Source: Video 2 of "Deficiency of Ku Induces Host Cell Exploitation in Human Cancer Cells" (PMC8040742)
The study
The authors delete XRCC6, the gene for the DNA-repair protein Ku70, in HCT116 human colorectal cancer cells using a tamoxifen-inducible Cre system, and film how the surviving cells behave and interact with their neighbours.

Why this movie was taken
It is part of the live-cell description of Ku70-deleted cells. Cells were treated with 10 nM 4-hydroxytamoxifen for 5 days. Two labelled populations, both Ku70-deleted, were mixed 1:1 one day before imaging: one has nuclei marked with H2B-EGFP (green), the other with H2B-mRFP (red). Matching membrane reporters were also introduced but are visible in only a small fraction of cells. Left panel: phase contrast; right panel: the same field with green and red fluorescence overlaid. The paper calls the large cell with red nuclei a giant cell; the yellow arrow marks the smaller, red-nucleus cell being followed. One frame per 5 min; printed clock (h:min:s) runs from 00:00:00 to 05:35:00. Scale bar 25 µm.

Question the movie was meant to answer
How do the arrowed cell and the giant cell behave over time, and how do they relate to each other?

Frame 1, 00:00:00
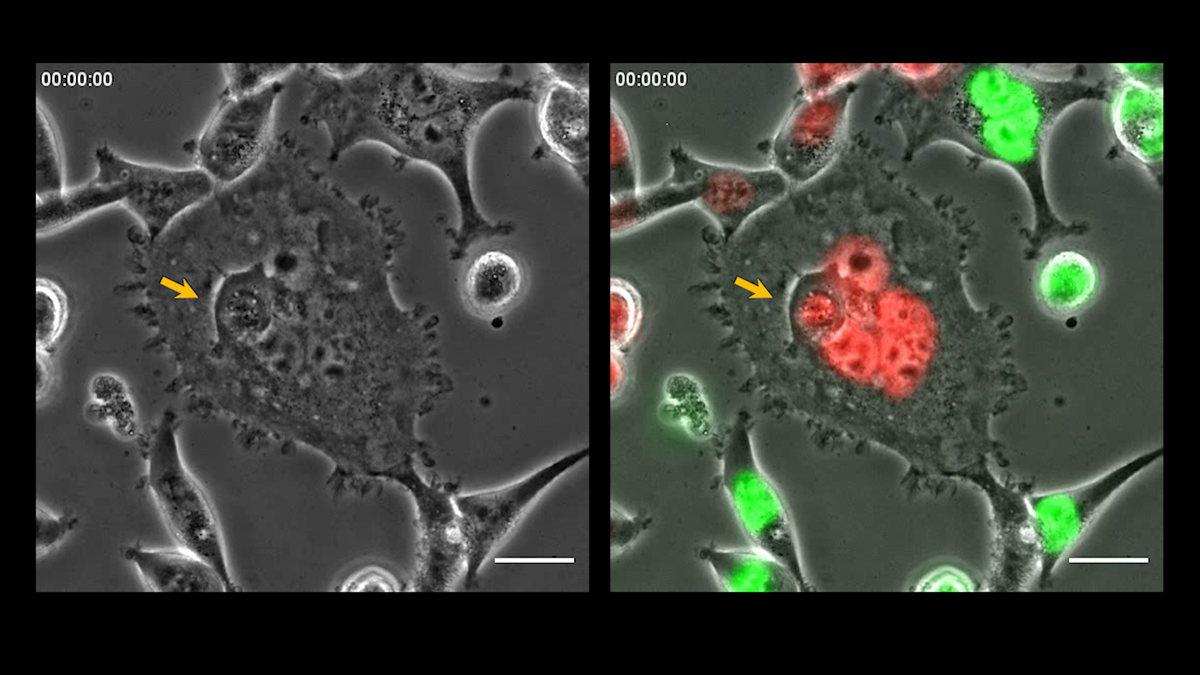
Ku70 pairs with Ku80 to cap broken DNA ends and start non-homologous end joining, and in human cells Ku also protects telomeres. Human cells without Ku are not viable in the long run (PMC2829059), although whether they die from telomere loss and DNA damage or from loss of other Ku functions is debated (PMC10374653). Some may copy DNA without dividing properly and become polyploid. The movie asks how one such giant cell relates to a small companion.

The giant is alive and well attached: it is spread very thin, roughly 90 µm across, and its margin carries many small ruffles, a sign of active actin at the edge. Its H2B-mRFP chromatin forms several large lobes or separate nuclei with prominent nucleoli, which fits failed division or repeated DNA replication, though cell fusion could also produce it. Neighbours are mostly spindle-shaped with single nuclei, while one rounded H2B-EGFP cell may be mitotic or dying.

The arrowed cell lies within the giant's outline, against its nuclei. It has its own small, granular H2B-mRFP nucleus, and a phase-bright crescent marks a boundary along its outer side. It could be enclosed in a vacuole after engulfment, forming from the giant itself, or simply lying above or below it. A single projected view cannot separate these, and the shared label does not reveal its parentage. Its movement relative to the giant should help.

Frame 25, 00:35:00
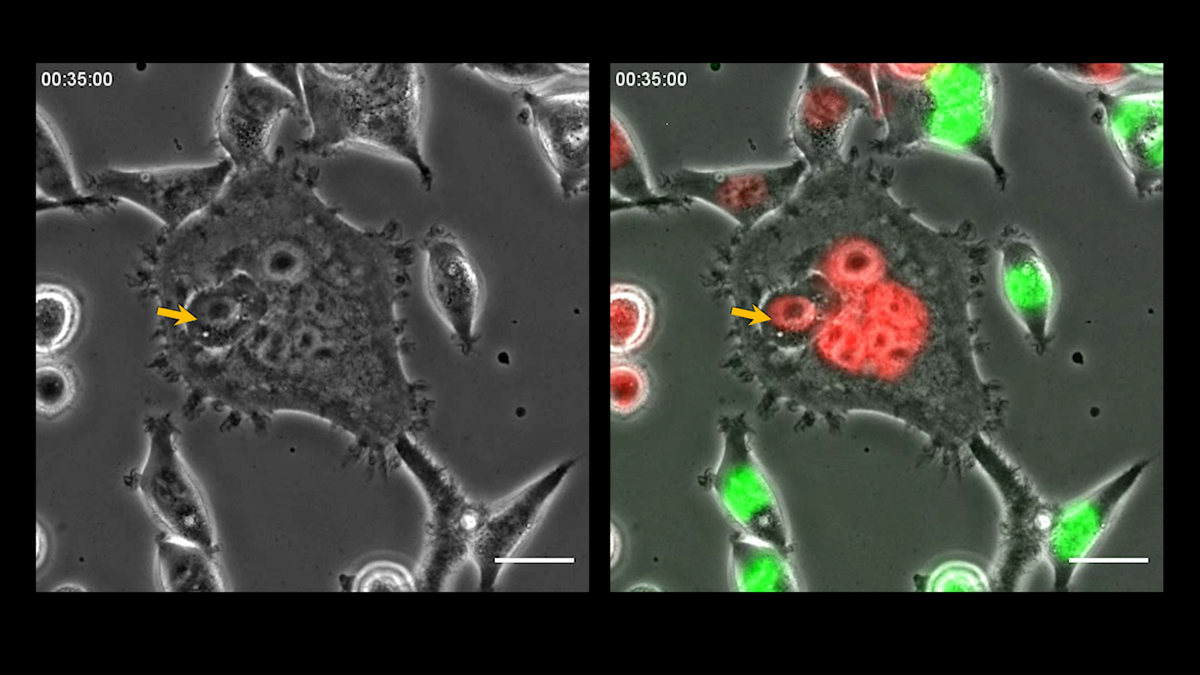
The arrowed cell is alive and motile, moving as a separate body from the giant. Over the first 15 minutes it spreads into a broad rounded shape over or under the giant's nuclei. It then draws in, and between about 20 and 35 minutes its H2B-mRFP nucleus shifts roughly 8 to 9 µm toward the giant's nearer margin. The nucleus elongates on the way and ends as a compact oval with one clear nucleolus, next to but mostly clear of the giant's chromatin. Such reshaping suggests actomyosin-driven crawling or squeezing, and argues against a dying or digested cell. It weakens the idea of a passive vacuole cargo, but a live engulfed cell could also move, so inside versus above or below remains open.

The giant keeps its nuclear lobes and ruffling edge while its lower margin pulls in. The rounded H2B-EGFP neighbour was not dying: it re-spreads into a spindle with one nucleus, without dividing here.

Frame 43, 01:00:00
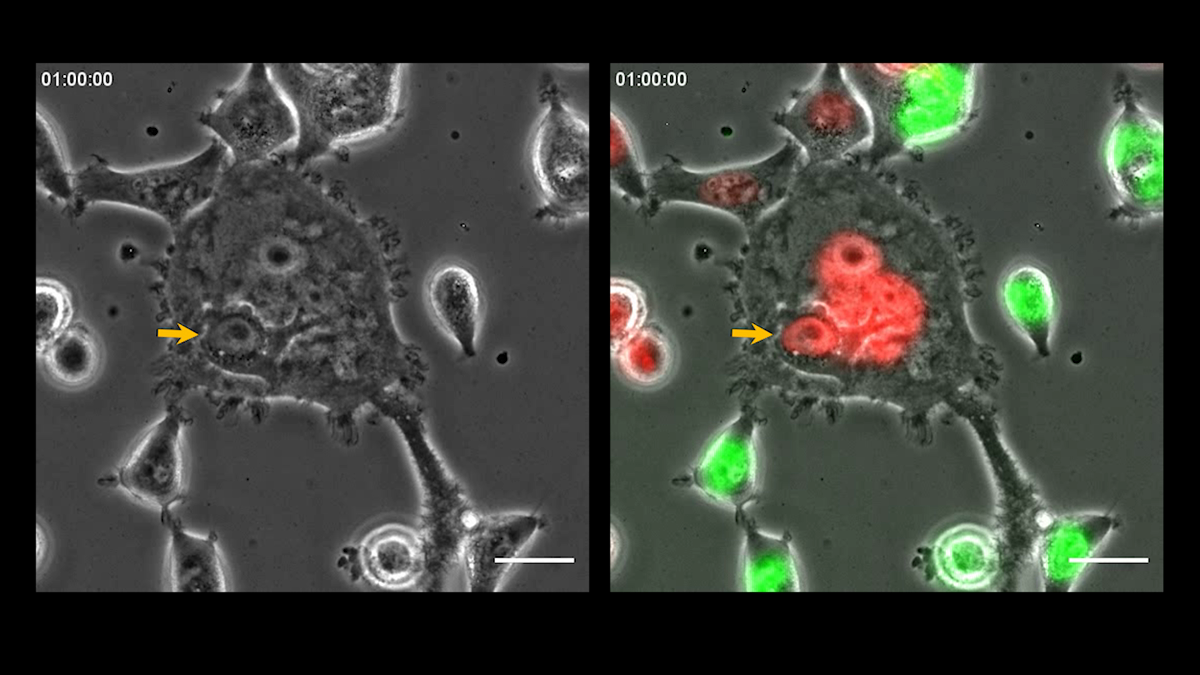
The arrowed cell keeps crawling but changes course. Instead of continuing out toward the giant's nearer margin, it turns back against the giant's chromatin by about 45 minutes, then slides along the edge of that mass toward the giant's lower side. Its H2B-mRFP nucleus covers roughly 10 µm relative to the giant's nuclei, rounding up and then lengthening, with its nucleolus intact. Such steering favours its own actomyosin-driven motility over passive carriage by the giant.

Its phase-bright borders also rearrange: a thin new edge appears on its lower side, and by 60 minutes wavy ridges cross the giant's chromatin. The cell may be spreading a thin sheet over or under these nuclei, but folding of the giant's nuclear surface could look similar. Nothing here shows a closed vacuole, and the cell stays within the giant's outline.

The giant draws in its lower corner while still joined to a neighbour's stretched process. The isolated H2B-EGFP spindle shortens to a teardrop, without dividing.

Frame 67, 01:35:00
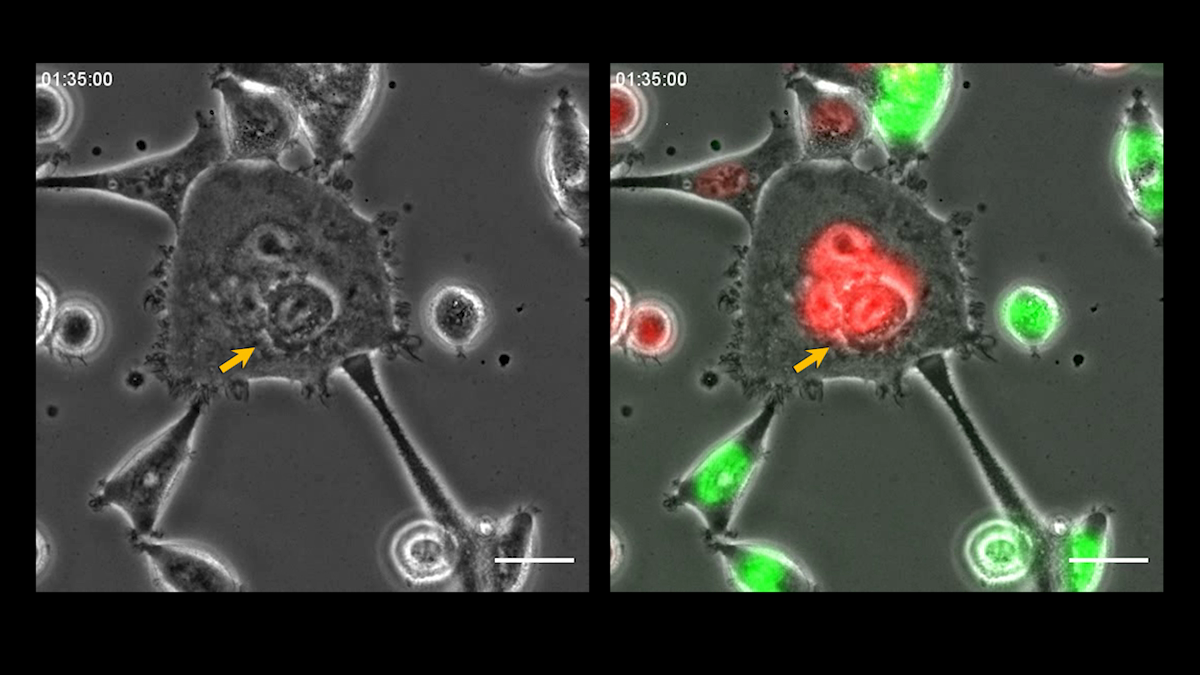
The arrowed cell crosses beneath, over or within the giant's nuclear region by leading with a broad protrusion and pulling its nucleus after it. Between 65 and 80 minutes its wavy front resolves into one continuous edge along the giant's lower chromatin, supporting the earlier idea of a spreading sheet. The small H2B-mRFP nucleus then follows, travelling roughly 23 µm relative to the giant's main nucleolus by 95 minutes, probably driven by actin protrusion and myosin contraction.

The giant's chromatin yields to it: H2B-mRFP dims ahead of the small nucleus by 80 minutes, and chromatin then flanks it on both sides, with a lobe filling the area it left. This suggests physical indentation rather than loose overlap. A nearly complete rim now surrounds the cell, which could be its own margin or a vacuole wall, so engulfment remains unproven.

The giant keeps ruffling while its neighbour's attached process thins. The H2B-EGFP teardrop withdraws its tail and rounds up, without dividing.

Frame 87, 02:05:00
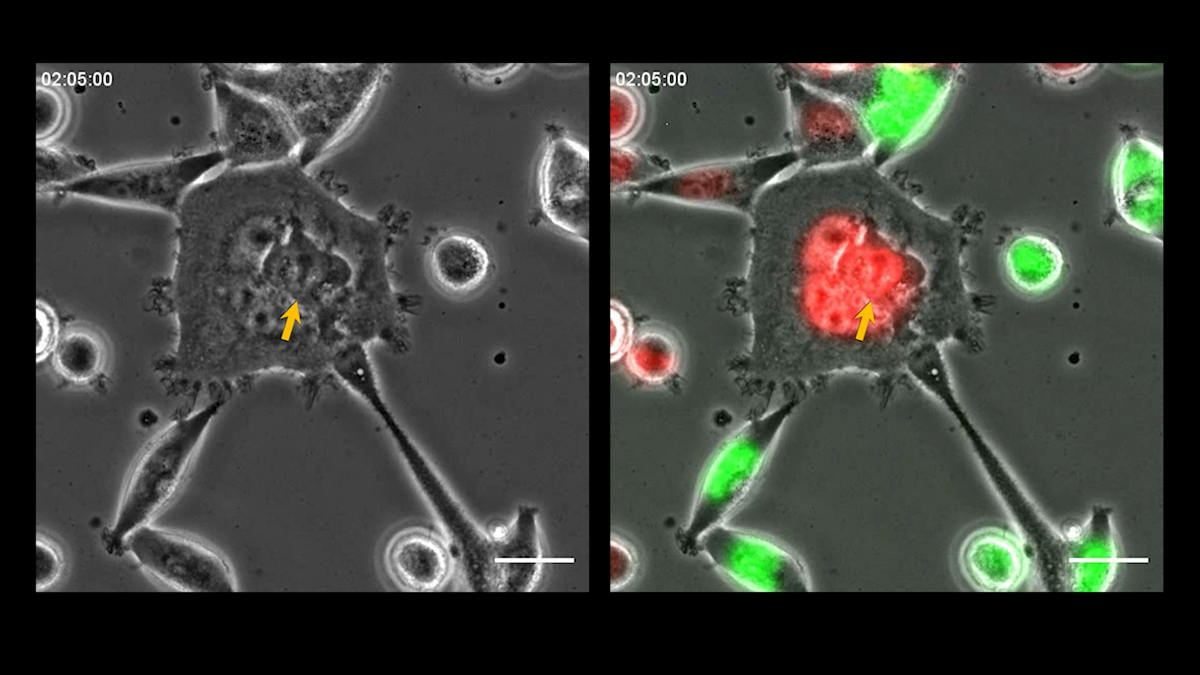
The arrowed cell keeps travelling around the giant's nuclei, now on the side opposite where it started, and switches from rounding up to sending out protrusions. Between 100 and 110 minutes its border forms a smooth, almost closed ring about 20 µm wide around the small H2B-mRFP nucleus, which would fit cortical myosin contraction. From 115 minutes the ring breaks into lobes, and by 125 minutes the outline is scalloped, with a chromatin-free knob on the outer side, perhaps a bleb or a small cytoplasmic lobe. Its nucleus moves roughly 11 µm relative to the giant's main nucleolus, further from its starting side and up along the far flank of the chromatin.

So quick a loss of the ring favours the cell's own margin over a stable vacuole wall, although a live cell could also distort a vacuole. Its depth stays unresolved.

The giant's nuclear lobes persist and its edge keeps ruffling, so it tolerates this movement. The isolated H2B-EGFP cell stays round, with no visible metaphase plate or division.

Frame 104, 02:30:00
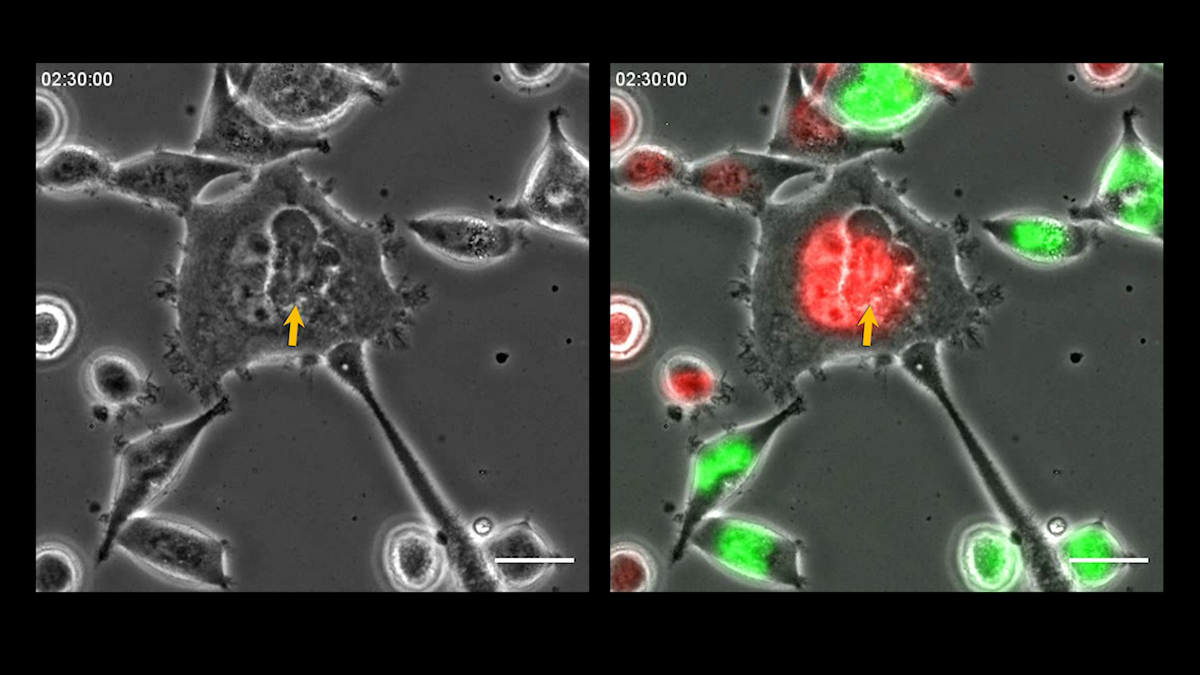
The arrowed cell polarises into a two-ended shape, then partly retracts. From 130 to 140 minutes it lengthens along the giant's chromatin and sends a dark, ragged protrusion roughly 10 µm beyond it, over or under the giant's cytoplasm. From its opposite end a straight, dark process grows across the giant's cytoplasm. At 140 minutes this runs unbroken to the giant's free margin, in line with a pointed tip that projects onto bare substrate; by 145 minutes it no longer reaches the edge. By 150 minutes the first protrusion has become a broad, smooth, chromatin-free lobe, while the small H2B-mRFP nucleus, now oval, has shifted only about 6 µm. Actin protrusion at two opposed ends, followed by cortical contraction, would explain the sequence.

A process crossing the giant's edge would mean that the cell touches the outside, beneath or on top of the giant, and is not sealed in a vacuole. The pointed tip could instead be one of the giant's own ruffles that happens to line up, so this is support and not proof. The long edge crossing the chromatin is probably the small cell's own margin. Its outer knob persists for about 25 minutes, too long for a typical bleb, and is probably a stable lobe or a vacuole.

The giant keeps its lobed chromatin and ruffling. The round H2B-EGFP cell re-spreads into a single-nucleus spindle, so its rounding was not mitosis completing here.

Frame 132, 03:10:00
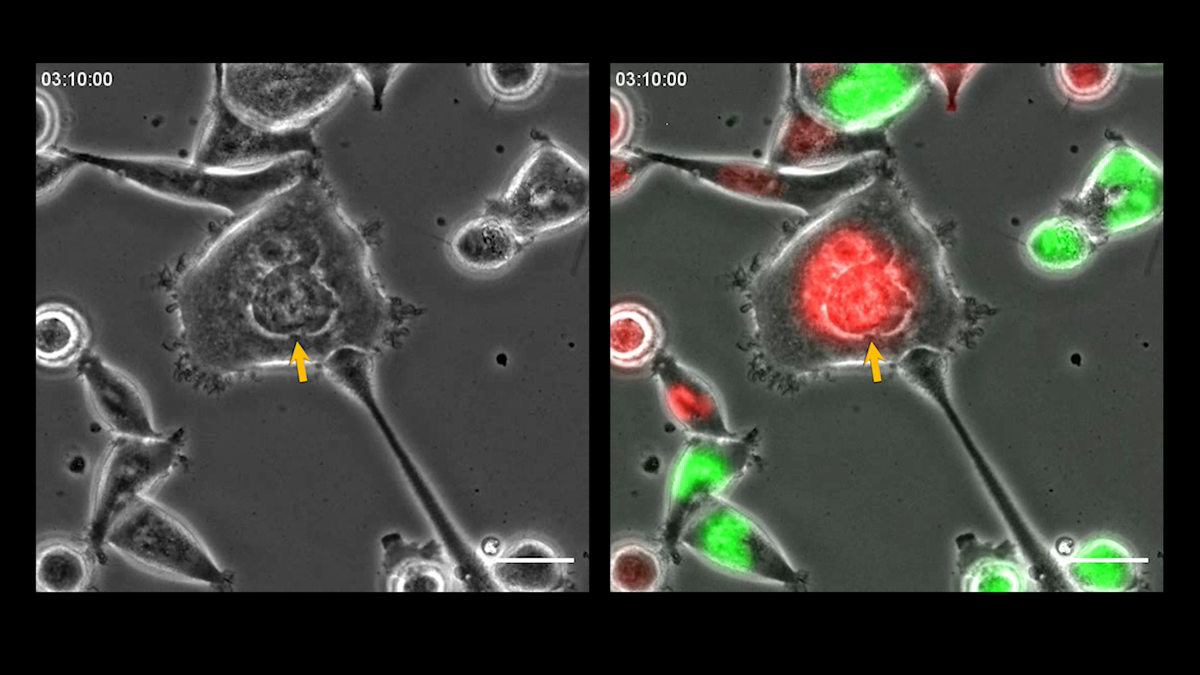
The arrowed cell gives up its extended shape, rounds up, then shifts toward the giant's lower side, repeating the cycle of contraction and crawling. Its chromatin-free lobe shrinks by 155 minutes and is nearly gone by 160, probably pulled in by cortical myosin. By 175 to 180 minutes a curved border surrounds a compact, rounded H2B-mRFP nucleus. By 190 minutes this border has shifted to form a bright crescent near the lower edge of the giant's chromatin, and one of the giant's own lobes shows again on the side it left. The repeated reshaping fits a living cell confined to, or choosing to stay on, this nuclear region, but does not reveal whether it is inside.

The giant's edge keeps ruffling. A neighbouring H2B-EGFP spindle abruptly withdraws its process from near the giant between 170 and 175 minutes, probably by losing adhesion, then starts re-spreading. The isolated H2B-EGFP cell reaches the giant's ruffles around 160 minutes, then withdraws and rounds up; the contact is brief and neither cell is taken up.

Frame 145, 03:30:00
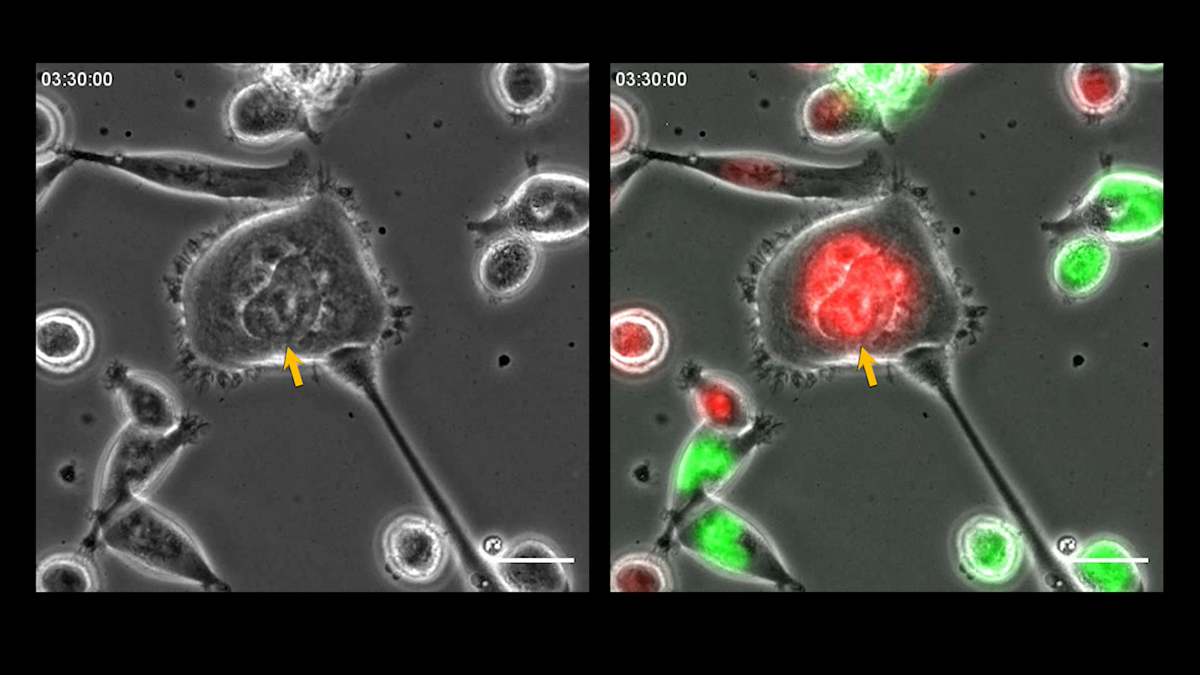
The arrowed cell leaves its rounded state and elongates again over, under or within the giant's nuclear region. At 195 to 200 minutes it is still rounded, with a small chromatin-free lobe on its outer side. By 205 minutes its border is drawn out into a long oblique edge, and by 210 minutes this edge curves across the giant's chromatin toward its upper lobes. Its nucleus merges with the giant's H2B-mRFP signal, so the leading end is uncertain. Renewed actin-driven spreading is likely, and the lost ring again argues against a rigid vacuole, though not against a compliant one.

The giant withdraws its lower outer corner and opens a gap from the spindle neighbour along its upper edge. Ruffles then line the freed margin, perhaps because lost contact permits local actin protrusion.

A large H2B-EGFP neighbour rounds up within five minutes, then becomes rough and blebbed by 200 minutes. This probably marks early apoptosis, but blebbing alone does not prove death.

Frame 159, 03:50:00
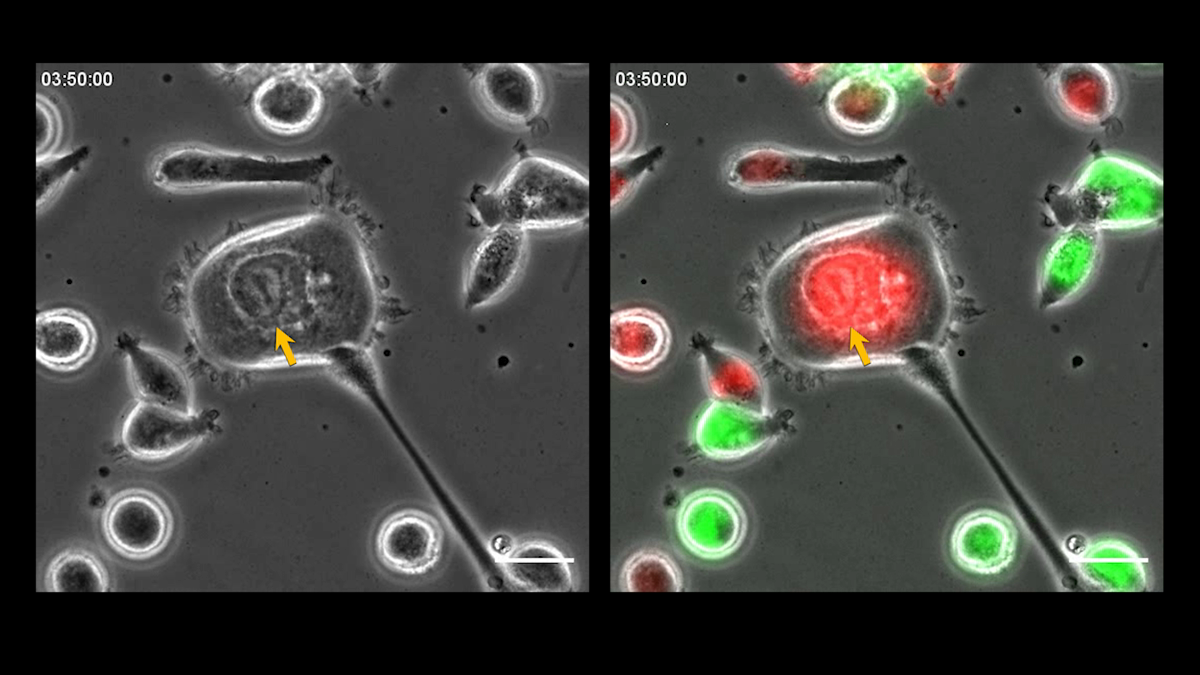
The arrowed cell gathers itself and then spreads again, this time into a broad, rounded shape over, under or within the near side of the giant's chromatin. Its long oblique border becomes wavy by 215 minutes and closes into a compact outline by 220. By 230 minutes a smooth arc about 25 µm across bounds it, with curved folds inside. Contraction followed by actin-driven spreading would explain this, although its nucleus is hard to separate from the giant's H2B-mRFP signal. A row of bright granules persists along the side facing the giant's other lobes, perhaps vesicles or small vacuoles at the interface. The arc could be cell margin or vacuole wall, so engulfment stays open.

The giant pulls in its upper corner between 225 and 230 minutes and narrows slightly, its brighter margins suggesting that it thickens as it contracts.

Retraction elsewhere is abrupt: two touching H2B-EGFP spindles part between 220 and 225 minutes, one rounding fully, and the spindle above the giant then withdraws its long tail. Sudden loss of adhesion under myosin tension is likely.

